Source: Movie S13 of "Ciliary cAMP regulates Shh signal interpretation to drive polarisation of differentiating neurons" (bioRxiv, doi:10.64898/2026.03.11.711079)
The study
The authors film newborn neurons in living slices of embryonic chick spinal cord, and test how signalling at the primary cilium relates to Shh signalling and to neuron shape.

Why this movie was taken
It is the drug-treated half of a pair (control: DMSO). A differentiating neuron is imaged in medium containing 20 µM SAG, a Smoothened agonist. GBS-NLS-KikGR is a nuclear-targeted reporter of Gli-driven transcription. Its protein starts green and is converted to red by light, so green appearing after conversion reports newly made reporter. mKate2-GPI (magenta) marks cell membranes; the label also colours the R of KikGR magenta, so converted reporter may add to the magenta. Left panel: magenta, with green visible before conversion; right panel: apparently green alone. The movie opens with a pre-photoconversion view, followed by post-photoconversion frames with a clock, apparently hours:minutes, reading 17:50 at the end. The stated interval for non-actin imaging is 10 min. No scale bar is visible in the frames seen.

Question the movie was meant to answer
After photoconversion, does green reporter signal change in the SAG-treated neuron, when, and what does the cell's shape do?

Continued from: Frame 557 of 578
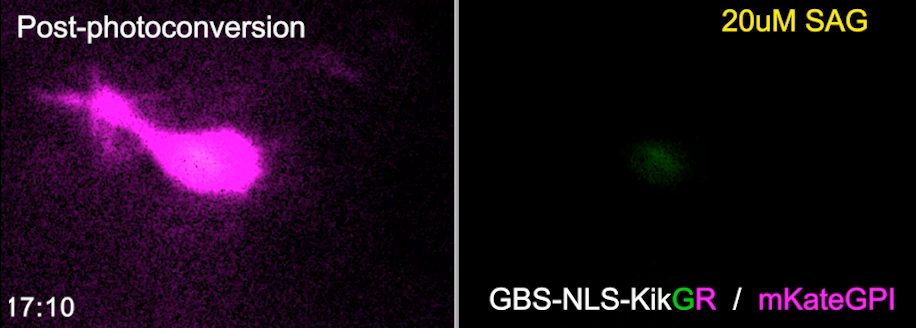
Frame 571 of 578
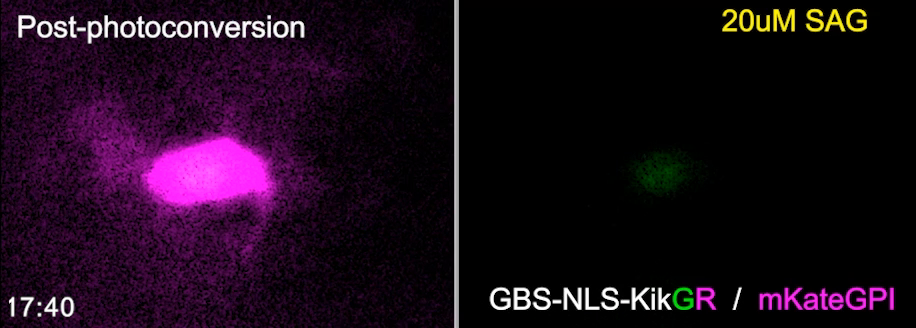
The neuron again gives up its stout process and sends a thin one from the opposite end, so the persistence of side I noted at 17:10 did not last as visible outgrowth. By 17:20 the growth-cone-like process has left only a broad haze along its route, and the soma is compact and angular. That haze remains through 17:40, when the soma tapers slightly toward it, so part of the process may survive out of focus; the same could apply to the rapid loss and return I described between 16:30 and 17:10.

The opposite end blurs outward at 17:20, bears a curved, beaded strand at 17:30, and keeps a shorter, fainter one at 17:40. This is probably actin-led probing without the microtubule filling that would thicken it.

The nucleus moves much less than its own diameter, and its faint unconverted KikGR holds nearly steady, so no renewed Gli-reporter accumulation accompanies this change under SAG.

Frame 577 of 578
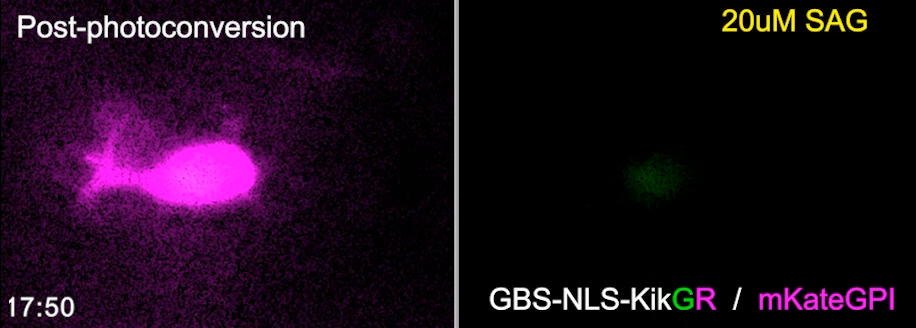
The neuron returns its outgrowth to the nuclear end, sending out a short, thick process with a splayed, growth-cone-like tip within 10 minutes, while the thin strand at the opposite end disappears and that end rounds off. Actin protrusions at the tip, with membrane and cytoplasm flowing into the neck, probably account for this, and actomyosin may round the rear. The old haze remains mostly beside the new shaft, with one spike reaching into it, so it is less likely than I suggested at 17:40 to be simply the surviving process out of focus. This end is reused repeatedly from 15:40, suggesting a bias, but polarity is still not shown to be fixed.

Nuclear unconverted KikGR is faint, perhaps slightly dimmer. Over the movie, reporter reappeared from 2:50 as the long process was withdrawn, rose to a maximum near 8:10, then declined to about a fifth of that by 15:00 and nearly levelled off. New Gli reporter was therefore made for about five hours, but sustained accumulation under SAG is not shown. The DMSO-treated neuron showed no return in its 5 hours of filming, so SAG is a likely cause of the rise, on one cell each.

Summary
In the canonical pathway, active Smoothened works through the primary cilium to shift Gli proteins toward activators; SAG engages Smoothened directly. Untreated chick neurons lose Gli reporter at apical abscission and do not regain it while the apical process retracts [PMC7252506]. Here the neuron opened spindle-shaped, with one long, probably apical process and reporter left from earlier Gli-driven transcription. Photoconversion cleared that pool by 0:00. The long process shortened from 2:40 and was gone by 3:20. Unconverted KikGR, newly made protein, stepped up at 2:50, was strong by 4:10 and kept rising in the nucleus to a maximum near 8:10. Meanwhile the neuron grew and withdrew exploratory processes from 5:20, and its nucleus advanced at 8:40–9:00, then backed away by 10:10. From about 11:20 it was often multipolar, its dominant process switching sides within tens of minutes, probably through actin protrusions competing for microtubules, membrane and cytoplasm. Nuclear reporter fell from about 9:20, halving roughly every 3.5 hours, and nearly levelled off from 14:40 at about a fifth of its peak. Outgrowth was biased toward one end from 15:00, but with repeated losses, so polarity was never shown to be fixed.

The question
Largely answered for this cell. New reporter clearly appears after photoconversion: it is near background through 2:40 (frames 41–121), steps up at 2:50 (frame 126), is strong by 4:10 (frame 166), peaks near 8:10 (frame 286), is about half of peak at 12:10 (frame 407) and faint at 17:50 (frame 577). The DMSO-treated neuron shows none through 5:00, when its filming ends, so SAG is the likely cause of the rise, though this is one neuron per condition. Withdrawal of the long process coincides with the onset, but maturation lag means transcription may have begun earlier, so their order is unresolved. The cell then remodels continually without settling on one axis, whereas the DMSO neuron keeps one lengthening process; a causal link from SAG to shape needs more cells.

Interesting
1. Reporter rises for about five hours, then falls with SAG apparently still present. Constant synthesis should give a plateau, and the membrane label brightened meanwhile, so synthesis probably dropped: the pathway may adapt, or the maturing neuron may lose competence. In a GPR161-knockdown neuron of the same study the reporter is still climbing at 14:30. Moderate confidence, since bleaching and nuclear depth compete. Reconvert at about 9:00 to measure new synthesis directly, with a constitutive nuclear reference and a short-lived Gli reporter.

2. New processes repeatedly appear as thin strands that thicken (12:10–12:20, 13:40–13:50, 15:10–15:20), while outgrowth elsewhere shrinks. Competition for microtubules or membrane could explain this, and filling did not guarantee survival. Another SAG-treated neuron, with an actin label, also shortens a long process soon after extending it. Confident about the switching, moderate about the mechanism; focus may exaggerate it. Image EB3 and Lifeact in full volumes, and stabilise microtubules locally.

3. The nucleus moved more than its diameter into the process at 8:40–9:00, then retreated about one diameter at 9:50–10:10. The neuron may possess migratory machinery without stable polarity, or the slice may have lost guidance or anchorage. Fairly confident of the advance, as a neighbouring nucleus barely moved; less of the retreat. Track the centrosome and inhibit dynein or myosin II.

